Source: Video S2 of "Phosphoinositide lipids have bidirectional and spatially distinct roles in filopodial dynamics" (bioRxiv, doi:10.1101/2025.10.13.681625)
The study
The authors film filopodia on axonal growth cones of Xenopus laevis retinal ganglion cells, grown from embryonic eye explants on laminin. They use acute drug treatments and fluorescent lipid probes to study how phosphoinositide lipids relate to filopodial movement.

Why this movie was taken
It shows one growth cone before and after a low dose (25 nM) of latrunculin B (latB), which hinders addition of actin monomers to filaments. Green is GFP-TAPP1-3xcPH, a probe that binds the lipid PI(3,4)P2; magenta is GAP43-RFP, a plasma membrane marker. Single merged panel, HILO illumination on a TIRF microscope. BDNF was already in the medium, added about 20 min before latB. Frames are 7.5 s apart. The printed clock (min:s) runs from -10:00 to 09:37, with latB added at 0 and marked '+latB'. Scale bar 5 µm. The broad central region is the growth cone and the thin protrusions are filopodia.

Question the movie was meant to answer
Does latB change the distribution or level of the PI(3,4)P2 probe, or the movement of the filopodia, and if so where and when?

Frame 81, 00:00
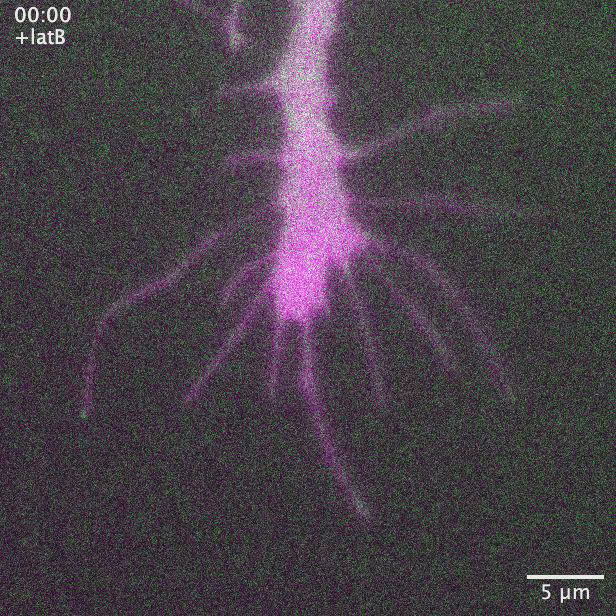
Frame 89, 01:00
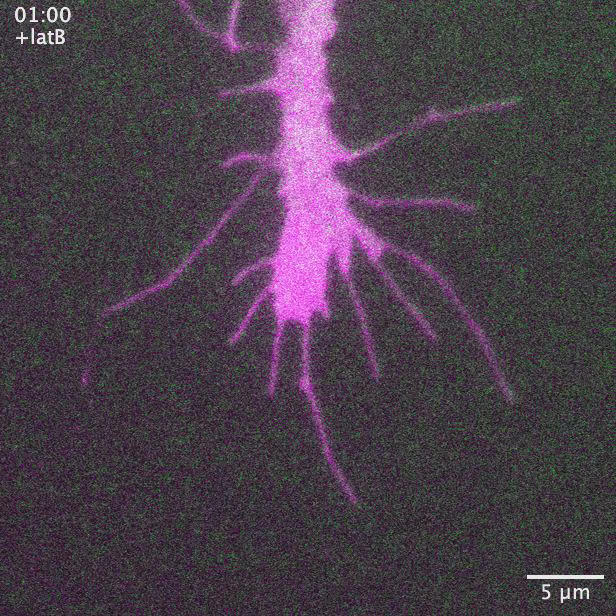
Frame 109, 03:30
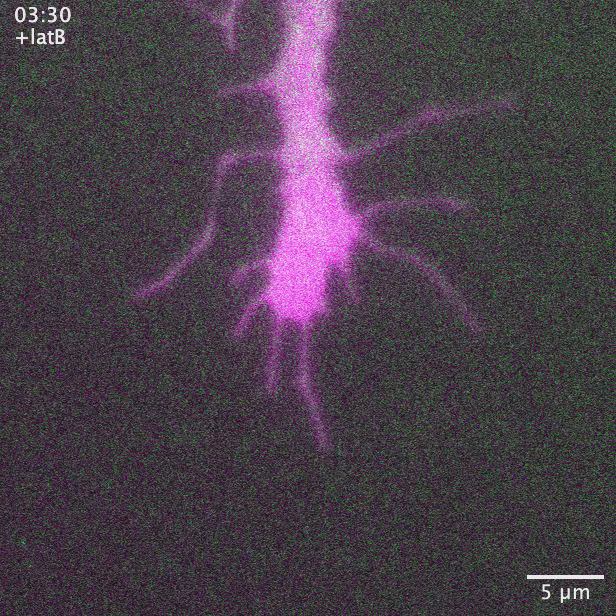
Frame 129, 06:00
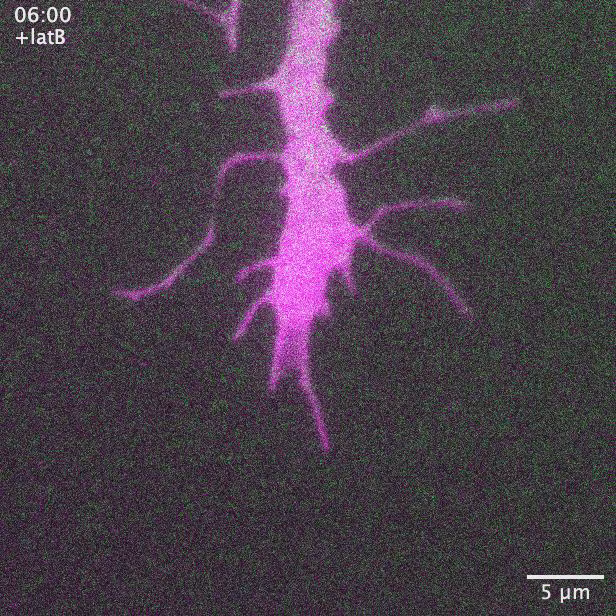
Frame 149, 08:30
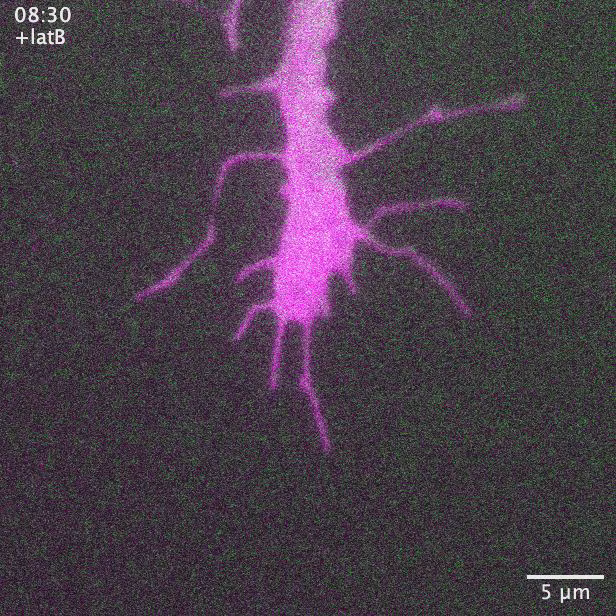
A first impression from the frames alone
Each filopodium seems to retract once and then lock, at staggered times. Seen: the front-corner filopodium loses roughly 4 µm or more by about 00:37 and then holds almost the same tip position for 9 min. The longest front one waits until about 02:08, shortens to 03:07 and holds. The outer front-corner one waits until about 02:37, recoils and then holds. At baseline the same tips repeatedly reversed. Inference: a uniform fall in monomer supply predicts more synchronous shortening. Staggered, one-way retraction followed by lasting arrest suggests a local switch, such as adhesion release and recapture, or a tip complex that fails and cannot restart. The long bent flank filopodium is an exception, since it regrows nearly 2 µm.

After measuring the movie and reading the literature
After latrunculin, filopodia shorten and mostly fail to regrow
On one growth cone given a low dose of an actin-blocking drug, filopodia shortened at different times over about three minutes and seven of eight did not regrow, but untreated tips also shorten at scattered times, so the change seen is in regrowth, not timing.

Three limits first: one latB growth cone, no vehicle-addition control, and no actin or adhesion marker. Cause and mechanism are untested.

Retinal growth-cone filopodia normally lengthen and shorten by turns. The first reader saw that after 25 nM latrunculin B each seemed to shorten once, at its own time, then freeze, and read the stagger as a local switch.

The behaviour is there, with exceptions. Of ten filopodia tracked, six lost 2-7 µm with half-loss times of 15, 15, 38, 68, 135 and 188 s. Five of the six then stayed within 0.13-0.26 µm for the last four minutes, against 1.2-4.1 µm before latB. A strict 'once, then lock' fits only four of ten: the longest shortens in two steps, R4 keeps creeping, R5 disappears, the bent one regrows about 2 µm, F2 had mostly shortened beforehand, and one never moved.

The inference from stagger fails. From arbitrary baseline moments, the same nine tips begin shortening with a spread of 62-83 s; after latB it is 65 s. Waits do become shorter, so latB, or the medium addition, also advances retraction; the earliest losses and the swinging of the bent filopodium coincide with addition.

What changes most is recovery. Within 120 s, 10 of 11 baseline retractions regrew, but 0 of 8 after latB, with one of the eight regrowing later. Removing baseline jumps that may be tracking errors leaves 5 of 6; with smaller retractions it is 7 of 11. The direction held at all eight settings, but events from one tip are not independent. Lock can also occur undrugged: one of six filopodia in Video S1 retracted and stayed still about 2.5 min.

Adhesion recapture is not shown: stopping points lie 0.5-2.4 µm from earlier minima. Failure of the tip machinery remains possible and cannot be separated here from lack of monomer. Global freezing is unlikely: one veil advanced about 3.4 µm and withdrew while six locked tips moved under 0.4 µm.

The paper shows this very cell stalled (Fig. 4C) and this longest filopodium retracting then flat (Fig. 4E), and reports stalling over 5 min. The same laboratory described a last protrusion cycle followed by stall after Cdc42 inhibition, and latrunculin A is known to still neuronal filopodia. What is left is a modest refinement: in one cell, stagger is ordinary and regrowth is what is lost.

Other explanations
(1) Local adhesion release and recapture (reader), about 0.12, may coexist. For: stepwise recoil and pause in the longest tip. Against: stagger equals baseline; stopping points lie 0.5-2.4 µm from earlier minima in 8 tips. Untested: no adhesion marker.
(2) Tip complex fails and cannot restart (reader's second option): compatible with my reading and not separable from lack of monomer here. What fails is the argument from stagger, not this mechanism.
(3) Medium-addition disturbance, about 0.15 as main cause of the early retractions: 3 of 6 half-losses fall within 40 s, and the bent filopodium lifts and swings at frames 83-92. It does not explain R4, longest and outer (68-188 s) or minutes of arrest. No vehicle control.
(4) Length or tip probe sets the delay: rho 0.65 (p 0.08) and 0.39 (p 0.35), n = 8. Neither shown nor excluded.
(5) Global freezing or ill health: one veil advanced about 3.4 µm at 5:37-6:07 and withdrew by 7:30 while six locked tips moved 0.13-0.39 µm. One event only.
(6) Spontaneous lock without drug: occurs, 1 of 6 in S1, so a single locked tip proves nothing; the shift across tips is what counts.

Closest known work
Source preprint 10.1101/2025.10.13.681625 (opened): same cell; stalling and one retract-then-flat kymograph shown; no stagger or regrowth test.
Nearest other paper: PMC11006392 (opened in passages): same laboratory and cell type; after Cdc42 inhibition, tip TOCA-1/Ena is lost, one last protrusion cycle runs, then no further cycles. Same: last cycle then lock. Different: drug and marker. Left as new: the baseline-matched stagger and regrowth counts, in one cell.
PMC2034605 (opened in passages): latrunculin A, 50 nM cuts exploratory motion within 5 min, 100 nM collapses filopodia and stops motion.
PMC7980258 (opened in passages): stochastic tip-complex fluctuations govern growth and shrinkage; unsynchronised tips need no adhesion switch (my inference).
Mallavarapu and Mitchison 1999: not opened, known from citations.

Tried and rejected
Stagger as a latB signature: rejected, spread equals baseline. My first '10 of 10 baseline regrowths': replaced by 10 of 11, or 5 of 6 without suspect jumps. Recapture at former tip positions: not shown; rank correlation with baseline minimum 0.86 is confounded by shared path origin. Length and probe as predictors of delay: not significant at n = 8. Not trusted: R5 track after 2 min, single-frame jumps of R4 and outer at baseline, and S1 tip B where it leaves its path at frames 15-40.

